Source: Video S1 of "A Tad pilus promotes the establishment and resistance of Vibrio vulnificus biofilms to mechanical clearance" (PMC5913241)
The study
The authors ask what a Tad pilus, a hair-like surface appendage, does in the estuarine bacterium V. vulnificus. They compare NT, a descendant of the parental strain that expresses the tad-3 pilus locus, with NT lacking the pilin gene flp, in assays of motility, attachment, aggregation and biofilm growth.

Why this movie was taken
It accompanies the experiments on biofilms in micro-fluidic flow-cell chambers. The text cites it when describing NT, so the strain is probably NT; the caption says only V. vulnificus. In those experiments the flow was 3 ml per min, but the caption does not state the flow for this movie. The frames seen are greyscale, without visible fluorescence; bacteria and clusters appear dark on a grey background. The caption calls it real-time tracking. It mentions parts A and B, the same area, with differently coloured arrows added by the authors to mark the events they follow. No clock, frame interval or scale bar is given or visible in the frames seen.

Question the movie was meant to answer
How do bacteria and bacterial clusters behave over time in one area of a developing biofilm?

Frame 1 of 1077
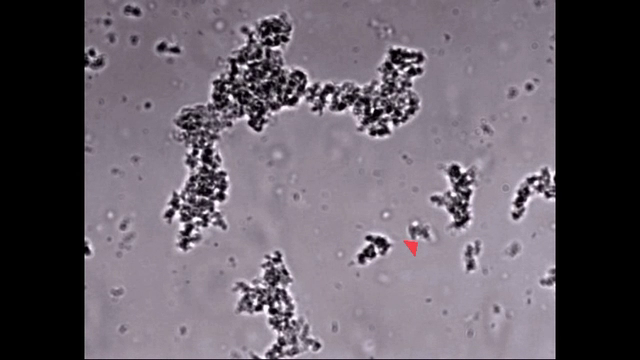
Vibrio vulnificus, a rod-shaped estuarine bacterium that swims with a polar flagellum, is building a biofilm here, and its cells are already partly gathered into aggregates. In other bacteria, Tad pili are thin fibres assembled from Flp pilin that help cells hold on to surfaces and to one another. The study asks whether the tad-3 pilus does this in V. vulnificus, where flow in the chamber both delivers cells and pulls on those attached. This movie, probably of the piliated NT strain, follows how bacteria and clusters behave; without the flp mutant alongside, it cannot by itself assign a behaviour to the pilus, which is too thin to see here.

The population now spans several levels of organisation: scattered single cells, clumps of a few cells, and large, irregular, branched aggregates, two lobes of which are joined by a narrow bridge of cells. Such open shapes would fit clumps sticking together where they touch, though growth in place or erosion by flow could also produce them. Some cells and clumps are blurred, so they lie at other depths, perhaps suspended or stacked above the surface. The authors' arrow marks a gap between a sharp small cluster and a fainter neighbour; one still frame cannot show whether either is attached or moving.

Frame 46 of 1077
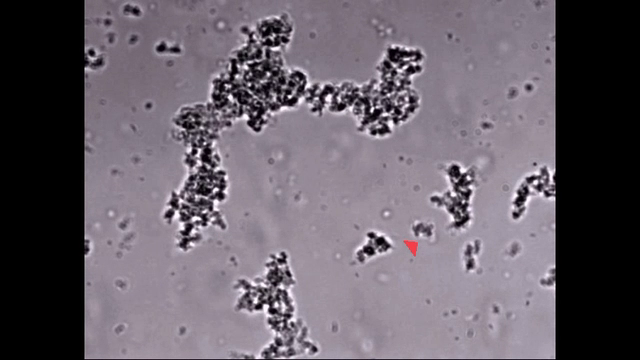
The large aggregates are holding together and holding their ground: their outlines and the narrow bridge of cells barely change, so cell-to-cell bonds and probably attachment to the surface outlast whatever forces act here. The lower branched aggregate does shift slightly at its upper tip, which suggests a cohesive but somewhat flexible mass, not a rigid one.

The small clusters are looser. The one beside the arrow stays put while its cells shift into a more wedge-like outline, as if it were tethered at some points and free to pivot or rearrange at others. Its fainter neighbour also changes shape and shifts a little, yet the gap between them remains, so they have not joined. Thermal jostling, fluid drag or flagellar activity could each drive this.

Around them, some single cells change position or come into focus while others stay, so a mobile population coexists with settled cells. No common drift is clear enough to reveal a flow direction.

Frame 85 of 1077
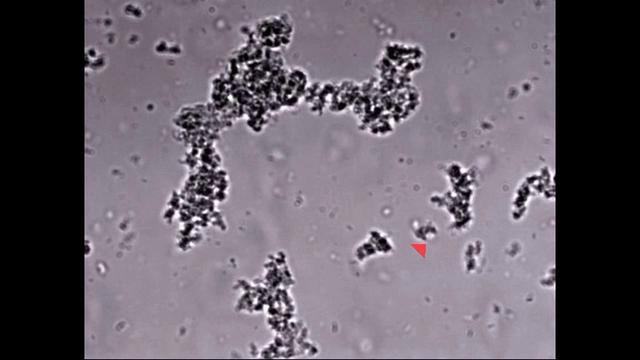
The small cluster beside the arrow remains cohesive but remodels: its cells shift from a triangular heap into a bent, arch-like row, while the group hardly leaves its place. This strengthens the idea of a few lasting contacts with some freedom to pivot, though a tether to the surface is still a guess. Its fainter neighbour reorients rather than travels. One end turns bright while another part darkens and sharpens, so it is probably tilting through the focal plane, held loosely or hovering just above the surface. The two have not touched, so there is still no merger.

Below the bridged aggregate, a single cell that has kept its spot since the start stays there again, which fits a loose surface contact. Late in the interval a second cell comes into view and moves up beside it, so the two look like a pair. A drift in depth past the first cell would look similar, so this is a meeting but not yet an attachment.

The large aggregates keep their shape, so this interval shows small-scale rearrangement at the biofilm's loose margins, without visible growth or detachment of the big masses.

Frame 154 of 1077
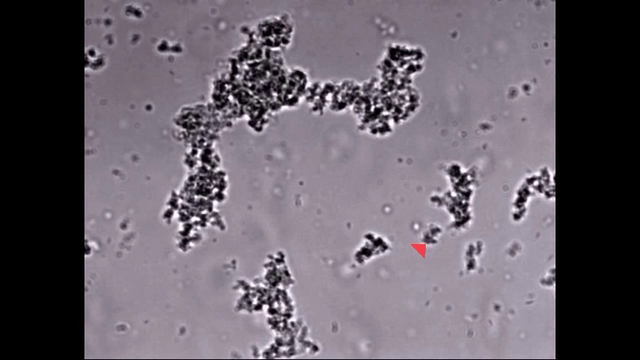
The fainter neighbour is loosely held: it drifts about one and a half cell lengths from the arrowed cluster toward the larger branched cluster on its other side, rotating as it goes. The drift is slow and fairly steady, and the surrounding clusters do not share it, so the whole field is not moving. A weak tether, slight drag or its own cells' flagella could each produce this. The neighbour now lies close to the branched cluster's lower end, but a gap of about a cell length remains, so no capture can be claimed.

The arrowed cluster folds from its arch back into a compact wedge without losing its place. This reversal favours pivoting or rolling about persistent cell-to-cell contacts over the addition of new cells, although tilt through focus contributes.

The cell below the bridge keeps its spot for a third interval, which makes a loose attachment somewhat more likely; it is hard to tell whether the second cell has stayed with it, because their outlines and sharpness keep changing. Other single cells nearby appear and vanish. The large aggregates remain stable.

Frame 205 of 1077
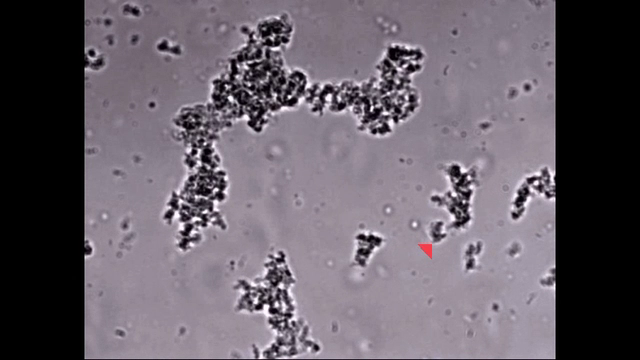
The faint neighbour keeps closing on the branched cluster, advancing about one cell length and turning slightly as it goes. Only a narrow gap now separates it from the cluster's lower tip, where capture would need cell-to-cell contact. Its slow, continuing approach, not shared by nearby clusters, could come from local fluid motion, diffusion biased by chance, or flagella of its own cells. An unseen tether drawing it in is possible, but pilus retraction cannot be inferred here. The authors' arrow has now moved along with it, so this neighbour is what they are tracking; my earlier "arrowed cluster" is better called the wedge cluster.

The wedge cluster rotates until its long axis stands nearly upright, with its cells keeping much the same arrangement and the group barely changing place. It therefore turns largely as one unit, which shows cohesion and fits a pivot at a loose surface contact better than fresh internal rearrangement. The large aggregates and their bridge remain stable.

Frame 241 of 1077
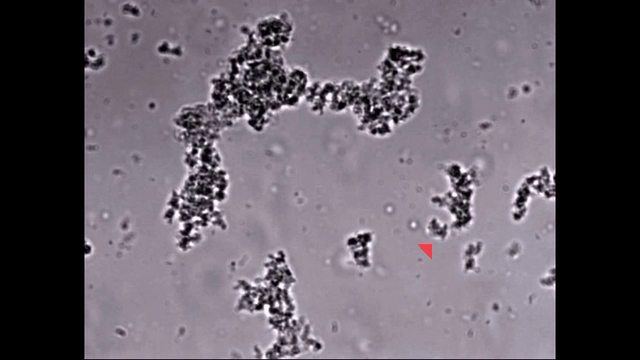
The faint neighbour has stopped advancing and now lingers beside the branched cluster's lower tip. It turns and spreads slightly in outline, but its distance from the tip hardly changes. The end of its earlier approach fits a first, flexible cell-to-cell attachment, which would hold the clump while leaving it free to swivel. Still, no clear bridge of cells spans the narrow space between them, and the neighbour is not quite in the same focus, so it could simply be hovering there. Capture is more plausible than before but not shown.

The wedge cluster swings its broad end away from this pair while its narrow end stays nearly fixed. That is the motion expected if one or a few cells at the narrow end are anchored and the rest are carried around by fluid or flagella, so the pivot now has a likely position. Its cells stay together through the turn, and the large aggregates and their bridge do not visibly change.

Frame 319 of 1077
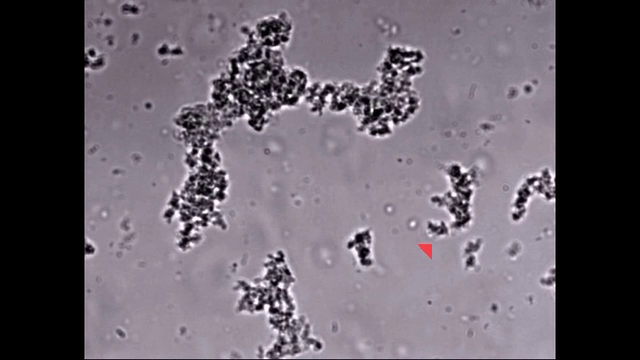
The tracked neighbour stays at the branched cluster's lower tip through the whole interval, turning without leaving. It gradually swings from a compact, tilted clump to one lying flatter and pointing toward the tip, and its cells become darker and sharper as they settle nearer the tip's focal plane. Staying this long after a steady approach favours a flexible hold, either on the tip or on the surface beneath it, over a chance pause. A thin gap is still visible, so any link would have to be finer than this image resolves, and a pilus is only one candidate, alongside matrix material.

The wedge cluster rolls again: its broad end narrows, a cell at its side juts out, and its narrow end shifts slightly. That weakens my earlier placing of the pivot at the narrow end; the contact may lie elsewhere beneath the cluster, or may move as it rolls. The large aggregates and their bridge remain stable, with no visible growth or loss.

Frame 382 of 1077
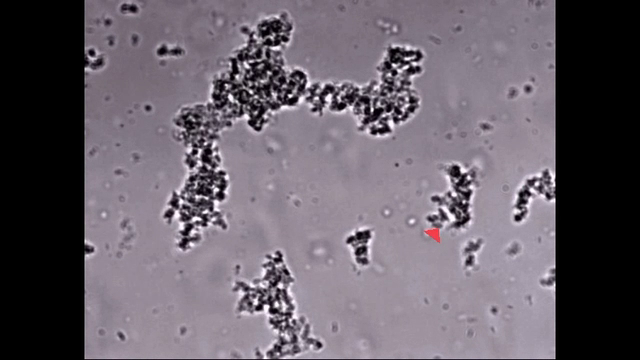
The tracked clump latches onto the branched cluster, and the final step is abrupt. It first holds its place at the lower tip, then swings slowly upward until it faces the notch between the tip and the cluster's side arm. There it almost stops, with a bright gap still open. In the last moments of the interval it jumps about two-thirds of a cell length in no more than two frames, and one of its end cells meets the cluster's flank. Nothing around it jumps at that moment, so this is the clump's own movement and not a shift of the field or a cut in the film.

A slow swing, a pause and a sudden closing step would fit a clump already loosely linked, whose cells come within reach of more partners and then bind, or a fine tether that shortens. A flagellar kick or a stray push of fluid could also do it, and pilus retraction remains a guess. A narrow opening remains lower down, so the two meet at a point instead of along a broad face. Both are similarly sharp, which supports real contact over overlap in depth, but lasting adhesion needs later frames.

The wedge cluster rolls slightly in place into a T shape; the large aggregates are unchanged.

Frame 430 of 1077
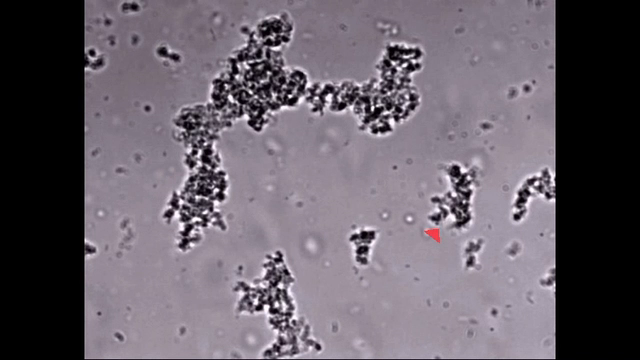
The captured clump is holding on, which supports adhesion over a passing touch. After its sudden step it scarcely moves: through the whole interval it stays in the notch below the branched cluster's side arm, with its inner end against the flank and no renewed gap there. Its free outer end draws in slightly and becomes darker and more compact, so the clump is probably still settling or tilting into the focal plane while its attached end is held. The opening lower down persists, so the union remains partial. Small early contacts of this kind could leave the open, branched outlines seen in the larger aggregates, but which adhesin holds them cannot be seen.

The wedge cluster rocks: its broad end shifts by less than a cell length toward the branched cluster while its narrow end barely moves, which makes a pivot near the narrow end more likely again. Beyond the bridged aggregate, a small clump of two lobes, each several times the size of a free cell, also swings about one end. The large aggregates are unchanged.

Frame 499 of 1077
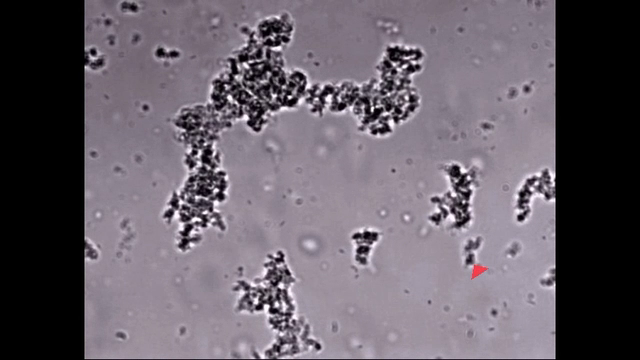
The captured clump stays joined to the branched cluster through another full interval. Its inner end shows no renewed gap and its outer cells keep nearly the same arrangement, so the junction now behaves as stable cell-to-cell adhesion. It has not spread into a broader face either, so a few contacts seem enough to hold the clump.

The authors' arrow now turns to a second small clump, just below the branched cluster's lower end. This clump keeps its shape and rises by only a fraction of a cell length, too little to call an approach; a clear gap of about two cell lengths remains. It looks softer than the cluster, so it probably lies at a slightly different depth and may be only loosely held.

The wedge cluster's broad end rocks slightly further toward the branched cluster while its narrow end stays put, again favouring a pivot there. The two-lobed clump beyond the bridged aggregate swings again without leaving, as a clump with one held end would. The large aggregates are unchanged.

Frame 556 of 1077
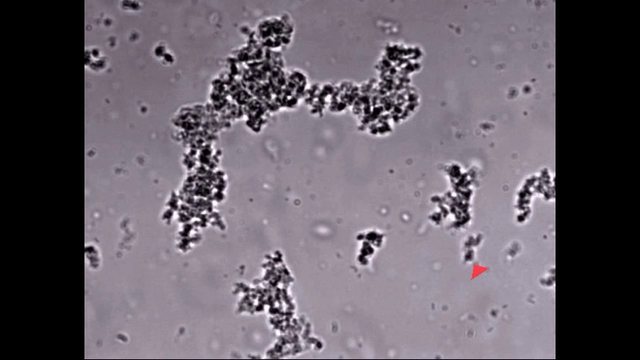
The second small clump is creeping toward the branched cluster's lower tip. It continues its earlier slight rise, now by more than half a cell length, while the cluster stays put, so the space between them narrows, and two intervals in the same direction make a real approach more likely than jitter. The clump keeps its shape and a gap remains, so it is not captured. Slow drift, a loose tether or flagella could each move it. The first captured clump remains joined.

A blurred body between the large aggregates, probably a cell or small clump suspended away from the focal plane, follows a slow, curved path and turns as it goes. It is not swept away, which suggests weak local flow at its depth, so swimming or diffusion may matter more than drag here.

The wedge cluster's broad end swings further toward the branched cluster, mainly late in the interval, while its narrow end holds. The two-lobed clump beyond the bridged aggregate similarly swings one lobe around the other. Both fit attachment at a few points. The large aggregates stay intact.

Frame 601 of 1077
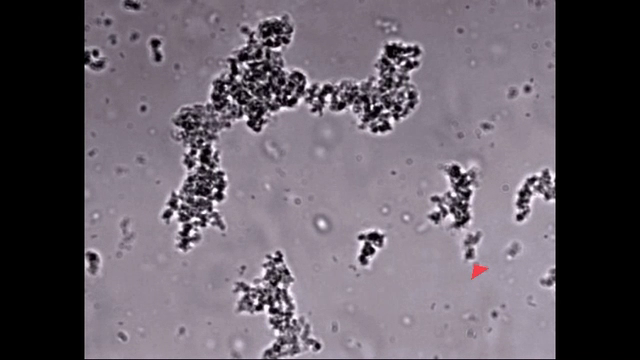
The second small clump edges a little closer to the branched cluster's lower tip, by a fraction of a cell length, while the cluster stays put. Three successive intervals of motion the same way favour a real, slow approach, but a gap somewhat longer than a cell remains, so this is still not capture. Its lower cells also sharpen, so it is probably tilting or settling in depth as it comes in. The first captured clump keeps its junction.

The clearest motion is in the two-lobed clump beyond the bridged aggregate. It turns from a diagonal to a nearly upright position, mostly in the second half of the interval. Both lobes are displaced, each by more than a cell length and the lower one by nearly two, yet they remain together. That weakens my earlier reading of one fixed end: the link between the lobes is firm, but their hold on the surface may be a loose tether or a shifting contact. Flagella or thermal jostling could drive the turn.

The wedge cluster barely moves, and the large aggregates and their bridge stay intact.

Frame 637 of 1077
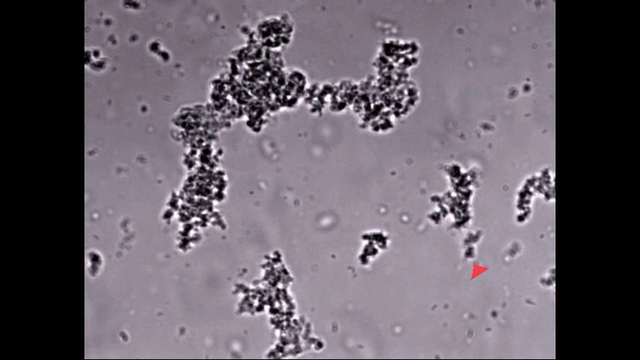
The second small clump slows to a halt beside the branched cluster's lower tip. After three intervals of slow approach it closes only a small part of a cell length more and then keeps its place and shape, with a gap of about a cell length still open. A flexible link too fine to see could have stopped it, as may have happened before the first clump was captured, but simple hovering fits equally well. The first clump stays joined.

The two-lobed clump beyond the bridged aggregate swings from upright to diagonal, mostly in the first third of the interval, then slows. This time the lobe farther from the aggregate's branches moves little while its partner sweeps more than a cell length, so one end again acts as the pivot. Its hold probably alternates between fixed and slipping contacts, while the bond between the two lobes persists.

The wedge cluster's broad end leans slightly toward the branched cluster as its narrow end holds, again fitting a point attachment. The large aggregates and their bridge stay intact, so cohesion at this scale outlasts the small-scale motion around them.

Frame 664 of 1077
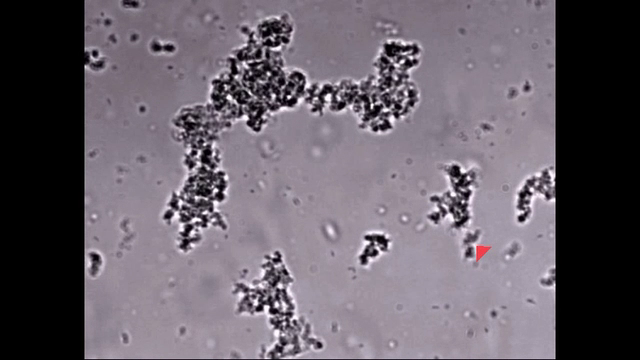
The second small clump stays parked beside the branched cluster's lower tip for another full interval, with the same outline and the same gap of about a cell length, so its approach has really stalled. The first captured clump lingered similarly before contact, though closer in, so a fine, flexible link would fit, but a separate hold on the surface fits equally well. The authors' arrow now moves up beside it, confirming it as their current subject.

The two-lobed clump beyond the bridged aggregate carries on its swing from diagonal to nearly level, mostly before the last third. The lobe farther from the aggregate's branches stays put while its partner sweeps more than a cell length, which strengthens the view that this lobe holds the pivot.

The blurred body between the large aggregates turns steadily through most of a quarter turn while drifting about its own length. It is probably a suspended cell or small clump, rotated and moved by diffusion, weak shear or flagella without being swept out of the area. The wedge cluster and large aggregates are essentially unchanged.

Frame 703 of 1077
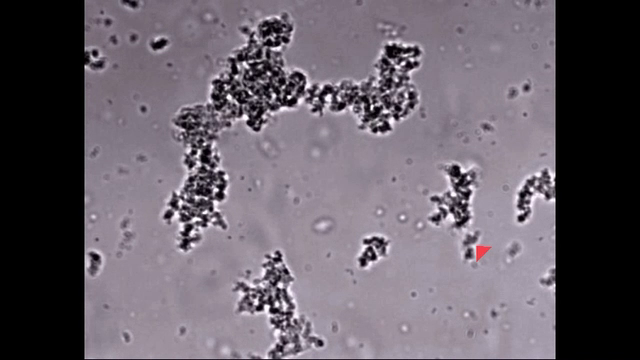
The second small clump is still held or hovering beside the branched cluster's lower tip. It keeps its shape and, after staying put for most of the interval, slips back very slightly at the end, so whatever holds it has some slack and need not be on the cluster. The first captured clump stays in its notch, but its junction pales to a faint seam as its inner cell turns a little. A point contact that tilts would look like this, so the bond is narrow and flexible, and a brief loosening cannot be excluded.

The mobile bodies turn most late in the interval. The two-lobed clump beyond the bridged aggregate stays level at first, then its inner lobe swings up and in over its partner until the two look like one short, dark body. It has probably tilted partly in depth, as a clump pivoting in three dimensions would.

The suspended body rotates about a quarter turn, faster toward the end, and drifts back roughly the way it came. Such a reversal argues against a steady flow at its depth.

The wedge cluster's upper cells draw into a more closed loop while its narrow end holds, so it tilts or flexes about that point. The large aggregates remain intact.

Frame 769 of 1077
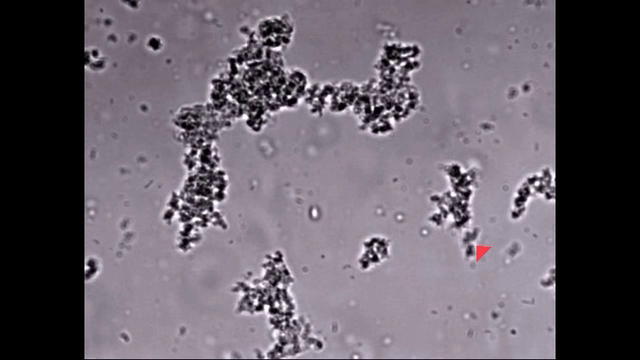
The second small clump moves again, first away from and then toward the branched cluster, so whatever held it still was not rigid. It slips back by about a quarter of a cell length, pauses, and from the middle of the interval advances by more than half a cell length, ending closer than ever. Its upper cells are now a little under a cell length from the cluster's lower tip. This back-and-forth fits a loose tether or shifting local drift better than a steady pull; pilus retraction remains a guess. The first captured clump stays in place, and the seam that had opened at its junction closes again, which supports a flexible but lasting bond.

The arched cluster beyond them flexes: its free lower end swings toward the branched cluster by up to about a cell length, so its chain of cells is cohesive yet bendable.

The two-lobed clump beyond the bridged aggregate tumbles through several orientations to a compact, round profile, probably near end-on, without leaving. The suspended body makes about a quarter turn and also drifts further than before, confirming it is unattached. The wedge cluster rolls into a rounder outline, its narrow end shifting slightly, while the large aggregates stay intact.

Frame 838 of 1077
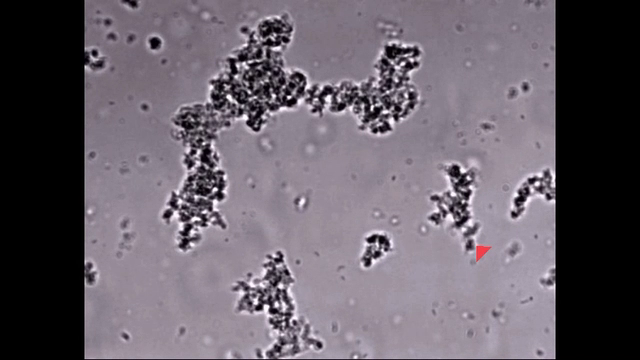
The second small clump now comes to rest close to the branched cluster's lower tip. It moves inward by about a cell length, mostly in the first third of the interval, then stops abruptly and holds there. Motion that ends at the cluster and stays ended fits a hold on the cluster better than another chance pause. Its upper cells are still softer than the tip, however, and a pale seam a little wider than a cell separates them, much as it did for the first clump before that one closed. This is therefore probable docking through a link too fine to see, not visible contact, and the force that drew it in remains unknown. The first captured clump stays joined.

The wedge cluster rolls into a more open hook, its upper cells arching while its narrow end shifts slightly: loosely anchored but cohesive. The suspended body tumbles from upright through level and back toward upright while drifting slowly toward the long arm of the bridged aggregate, still unattached. The large aggregates stay intact.

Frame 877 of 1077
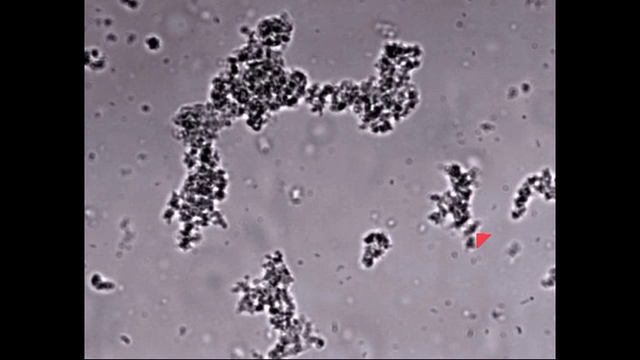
A loose clump that had been rolling along the field's edge, partly cut off by it, now comes fully into the scene below the long arm of the bridged aggregate. It turns from upright to nearly level while moving inward by one or two cell lengths, and its cells sharpen into a short bent row that stays together. Turning and travelling as one unit shows firm cell-to-cell bonds with little hold on the surface. The neighbouring aggregate and the faint cells nearby do not move with it, so local eddies, a slipping tether or its own flagella are likelier drivers than a common flow.

The second small clump remains beside the branched cluster's lower tip and edges inward by only a fraction of a cell length. This persistence strengthens the case for docking, although the pale seam and its softer focus still leave direct contact unproven. The first captured clump stays joined.

The wedge cluster's hook rolls into a more compact form in place. The suspended body tumbles and drifts further toward the long arm, still free. The large aggregates and their bridge stay intact.

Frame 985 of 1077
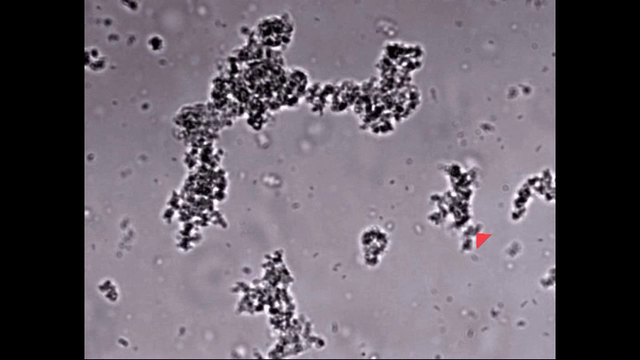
The second small clump keeps its place at the branched cluster's lower tip but swivels there, which fits docking through a few flexible contacts. Its lower end swings by a fraction of a cell length toward the underside of the cluster, while its upper cells stay near the tip without moving further in. They are still softer than the tip and a thin pale seam separates them, so I would call this probable adhesion, not proven. The first captured clump stays joined.

The loose clump at the edge folds from its bent row into a compact group early in the interval, moving a little over a cell length, then mostly lingers and turns slightly. Its cells stay together, so their mutual bonds are firmer than its hold on the surface, if it has one.

The wedge cluster rolls from a hook into an upright, rounded ring on a short stem, staying cohesive and roughly in place. The suspended body keeps tumbling and drifts on a curved path toward the long arm, still free. The large aggregates remain intact.

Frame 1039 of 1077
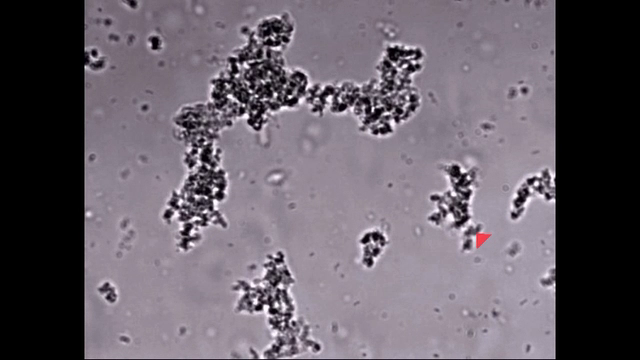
The second small clump is still held at the branched cluster's lower tip. It no longer creeps or swivels noticeably, so its docking now looks steadier. Its softer focus and the pale seam still keep the adhesion probable rather than proven, and the first captured clump stays joined.

The suspended body shows what an unattached one does nearby. It shortens to a compact, bright spot and then lengthens again at a new tilt, as an elongated clump would when it tips nearly end-on and back. It first edges toward the long arm, then reverses and drifts away, so its earlier approach was not a directed path to capture. Such wandering fits diffusion or weak eddies, though flagella could contribute.

The wedge cluster's ring rolls into a narrower, open-sided hook, mostly late, with its stem shifting slightly: cohesive but loosely anchored. The lower branched aggregate sways, its two ends shifting slightly in opposite directions, so even a large aggregate can rock without breaking. The bridged aggregate holds its shape.

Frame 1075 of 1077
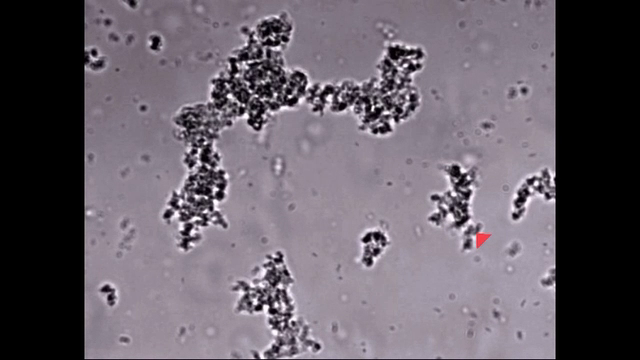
The second small clump stays at the branched cluster's lower tip, with no new shift or swivel, and the first captured clump also stays joined. By the end of the movie the cluster has therefore gained one clump by clear contact and probably a second, although the pale seam beside the second never closes and its softer focus leaves a difference in depth possible. This shows that aggregates here can grow by accretion, but not that the Tad pilus makes the bonds.

The suspended body turns steadily from nearly level to upright while drifting about its own length, or nearly two cell lengths, toward the bridged aggregate. It now looks like a short row of bright spots, so it is more likely a small clump than a single cell. It remains free, and its tumbling still fits diffusion or weak eddies.

The loose clump below the long arm refolds late from a compact group into a bent column, cohesive but barely anchored. The wedge cluster only rocks slightly, and the large aggregates stay intact.

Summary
*V. vulnificus* cells here hold one another more firmly than small clusters hold the surface, and a settled aggregate gains material when loosely held clumps reach it. The first tracked clump drifted toward the branched cluster (about frames 85–205), lingered and turned beside its lower tip (205–343), then swung slowly toward the notch below the side arm. At frames 381–383 it closed the last gap in one jump of about two-thirds of a cell length and then stayed put to the end; its junction paled briefly (about 685–730) and recovered. A second clump crept toward the lower tip (about 460–620), paused (to about 680), slipped back slightly, then advanced again and stopped by about frame 790, about three cell lengths from where it began. It remained there through frame 1075, but a pale seam a little wider than a cell never closed, so its docking is probable, not proven.

Meanwhile, the wedge cluster and a two-lobed clump rolled and pivoted within a few cell lengths, and a suspended body tumbled and wandered without being swept away. The large aggregates and their narrow bridge stayed intact, with only slight swaying; the total area covered by dark cells changed by only a few per cent, so there was no visible growth. The forces and adhesins responsible cannot be seen; Tad pili are one candidate. In other work, *V. vulnificus* lacking all three *tad* loci formed less biofilm (PMC6748444).

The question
The movie answers the question partly. Bacteria and clusters in this area range from stable aggregates, through clusters that turn while staying nearly in place, to drifting bodies. Small clumps can join a larger cluster as units: frames 1, 241 and 382 show the first clump's approach, pause and contact, with persistence through 1075. Frames 556, 769, 838 and 1075 show the second, probable docking. Two events in one area do not show how common this is, or how much cell division contributes. Without a clock or scale, rates are unknown. Without the *flp* mutant in the same assay, the behaviour cannot be assigned to the pilus.

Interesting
1. Both clumps paused near the cluster, and the first then closed its gap in a sudden step while everything around it stayed still. A fine link that shortens, or cells that bind once within reach, would fit; so would a flagellar kick or chance. Tad pili extend and retract in *Caulobacter* (PMC11300603), but nothing here shows a pilus. I am confident of the jump and have low confidence in any cause. Labelled pilin and matrix, *flp* and flagellar mutants, and tracking of many clumps could separate these.

2. The wedge cluster rolled repeatedly while staying nearly in place (frames 241, 556, 769, 1075). I am fairly sure cohesion exceeds its surface hold, but unsure where it is anchored or what drives it. Three-dimensional imaging, a non-flagellated strain and stepped flow would test this.

3. The captured clump kept a small contact and did not visibly spread along the cluster. Narrow bonds that bend a little but last could therefore preserve open, branched shapes, perhaps leaving channels for nutrients. I am moderately confident about the limited contact, but the function is a guess. Longer three-dimensional imaging with fluorescent tracers could test whether contacts broaden and gaps stay permeable.

